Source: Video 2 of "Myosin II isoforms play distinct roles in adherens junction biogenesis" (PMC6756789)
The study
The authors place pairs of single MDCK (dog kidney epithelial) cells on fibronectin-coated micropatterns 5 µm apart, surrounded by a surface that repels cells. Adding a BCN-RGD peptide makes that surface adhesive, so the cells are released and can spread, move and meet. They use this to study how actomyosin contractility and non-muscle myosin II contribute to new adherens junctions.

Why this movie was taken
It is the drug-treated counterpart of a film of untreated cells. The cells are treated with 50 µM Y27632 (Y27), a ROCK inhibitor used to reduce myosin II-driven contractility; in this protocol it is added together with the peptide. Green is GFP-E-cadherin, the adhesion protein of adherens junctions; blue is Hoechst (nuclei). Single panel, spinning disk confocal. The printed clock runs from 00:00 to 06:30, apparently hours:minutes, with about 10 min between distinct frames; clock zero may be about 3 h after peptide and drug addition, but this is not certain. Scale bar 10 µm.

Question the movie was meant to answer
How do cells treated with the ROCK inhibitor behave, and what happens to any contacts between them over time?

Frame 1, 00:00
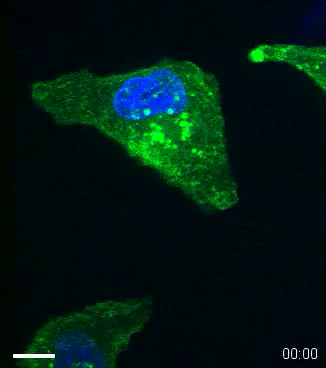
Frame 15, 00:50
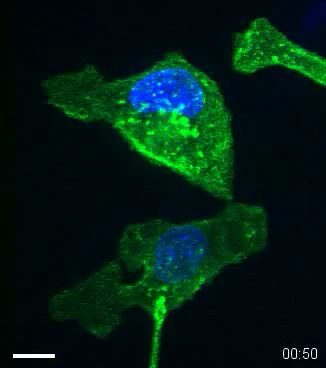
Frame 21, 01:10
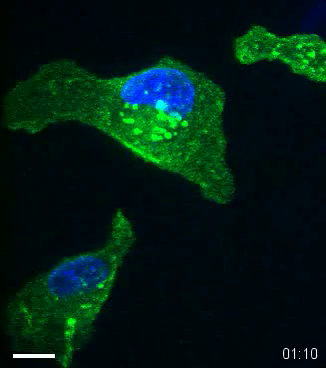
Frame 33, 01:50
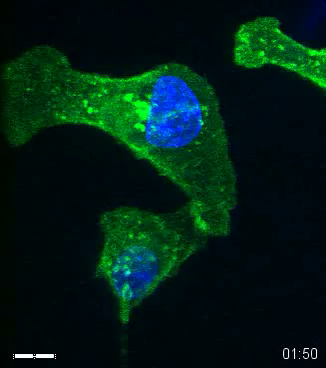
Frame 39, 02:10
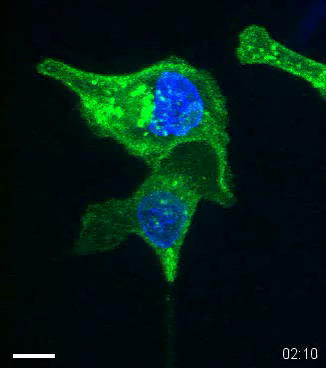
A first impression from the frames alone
The upper cell keeps two margins at nearly fixed places for over four hours, and its last tail anchor lies there. The two outer margins away from the lower cell stay within a few micrometres from 00:00 to about 04:20, while the other two arms cycle by tens of micrometres. The upper margin stays put even longer: the rear cap at 05:10 and the knob at 05:20 sit where that margin was at the start. The notes ascribe slow rear release to ROCK inhibition. A rival cause is that this ground is the original fibronectin micropattern, more adhesive than the BCN-RGD surface around it. Adhesion history, not only low contractility, could then set where the tail sticks. The pattern itself is not visible, so its position is a guess.

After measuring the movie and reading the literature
A cell edge keeps returning to one line
In one film, one drug-treated kidney cell kept its top and right edges within about a micrometre or two of the same lines for over four hours while its other arms swung by tens of micrometres, but the film cannot show whether the ground beneath or the cell's own polarity held them there.

What holds this cell's edge cannot be decided from the film: nothing in it shows the adhesive surface, and no second drug-treated field exists to compare. What is seen is one cell.

That cell, treated with a ROCK inhibitor, sends one arm left and one down and pulls each back repeatedly. Its top and right edges stay put. In all 26 images from 00:00 to 04:10 they lie within SD 0.7-1.2 µm of fixed positions, against SD 8 µm for the left arm. Drift is at most 0.1 px and usual thresholds agree. The edge shows no net drift over 160 min; whether its small movements are active or measurement noise is unclear. When the cell moves down, its rear stays at the old top margin until 05:20 and lets go between 05:30 and 05:40. The observation is confirmed.

The first reader held a second tail as evidence against a substrate cause. Its tip in fact lies inside the ground the cell had always covered, in 5 of 5 images. Tails on ground just left are, however, expected of any moving cell.

Is the held ground the printed pattern? Figure 1a shows teardrops about 16 x 10 µm (by eye); the permanently covered area is 37 µm long and 601 µm2. One such pattern cannot outline it, though it may lie beneath.

A wider idea, that the ground sets a limit, is slightly favoured. Ground above and to the right is scarcely entered, while left and bottom ground is. One second cell, in the last image, lies 94% within the first cell's usual footprint, with 20 µm of its contour within 1 µm of the old edge; random placements do this in 0.4-3%. But the test was chosen afterwards, the match was 0-6 µm ten minutes earlier, the lower part of its front is 9-27 µm short, and stopping is not shown.

Ordinary polarity is nearly as likely: an untreated cell in Video 1 has equally steady margins, so the effect is not drug-specific. Slow rear release under ROCK inhibition is known and may shape the tails.

The paper prints early stills of this film without analysing edges or pattern position. MDCK footprints that confine cells and help later ones are published, and RPE1 cells linger on a pattern after the same release. This is at best one new case of a known kind. Labelled fibronectin with and without drug would settle it.

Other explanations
1. Intrinsic polarity: an ordinary quiet side of a cell whose protrusions point left and down. About 40%. For: equally steady margins in the untreated cell. Against: does not predict the second cell's partial match, itself weak.

2. Slow rear release from low contractility, about 7% as the main cause of the margins. Long trailing ends under Y-27632 are known, and it probably shapes the thin tails; it does not explain a margin fixed for over four hours before that side was a rear.

3. Repulsion by the top-right neighbour, about 7%. Could hold the right margin, not the top one. Against: when the cell left at 05:20-06:00 the neighbour withdrew instead of advancing.

4. Artefact (drift, threshold, duplicates): about 1%.

Within the ground explanation, a cell-laid footprint cannot be told from printed fibronectin or a repellent strip. For a footprint: MDCK cells lay them, and 97-100% of the second cell lies on ground the first had visited, though that area is large and no chance test was made for this figure. Against: no matrix stain; the first cell spread freely onto other ground at 04:20-05:20.

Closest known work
Nearest: PMC8257581 (opened). MDCK cells deposit fibronectin- and laminin-containing footprints, reverse at the edge of visited ground, and move farther on ground conditioned by earlier cells, in 1D and 2D. Same: cell type, return to a fixed edge, reuse of another cell's ground. Different: trajectories of hundreds of cells, no release pattern, no ROCK inhibitor in the passages read, no second cell's outline matched to a first. What is left as new is only one cell's margin held under ROCK inhibition and one last-frame partial match.

PMC8963884 (opened): RPE1 cells with the same BCN-RGD release remain on a round fibronectin pattern for about 5 h. Same: lingering after release. Different: cell type, no ROCK inhibitor, no margin or tail position in the passages read.

PMC4848558 (opened): Y-27632 gives elongated trailing ends in monocytes. Same: long tails. Different: cell type, no anchor location.

Van Dongen 2013, the method source, was not found by search.

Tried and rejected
Drift, duplicated frames and threshold as causes. Matching the core to the printed teardrop: vaguely tear-shaped but 37 µm long against about 16 µm. Video 1 as an absence control: it shows steady margins too. The reader's point that the second tail anchored at a new site: wrong. Leftover signal in the vacated core as the source of the second cell's match: the first cell's overlap with the core fell to 0.02 by 06:10 and 0.00 at 06:30. Reading the negative step correlation as active return: dropped, since localisation noise gives nearly the same. Anchoring time on versus off the core: too few tails. Searches 20, 24, 32 gave nothing closer; 35 gave only PMC8257581 again.

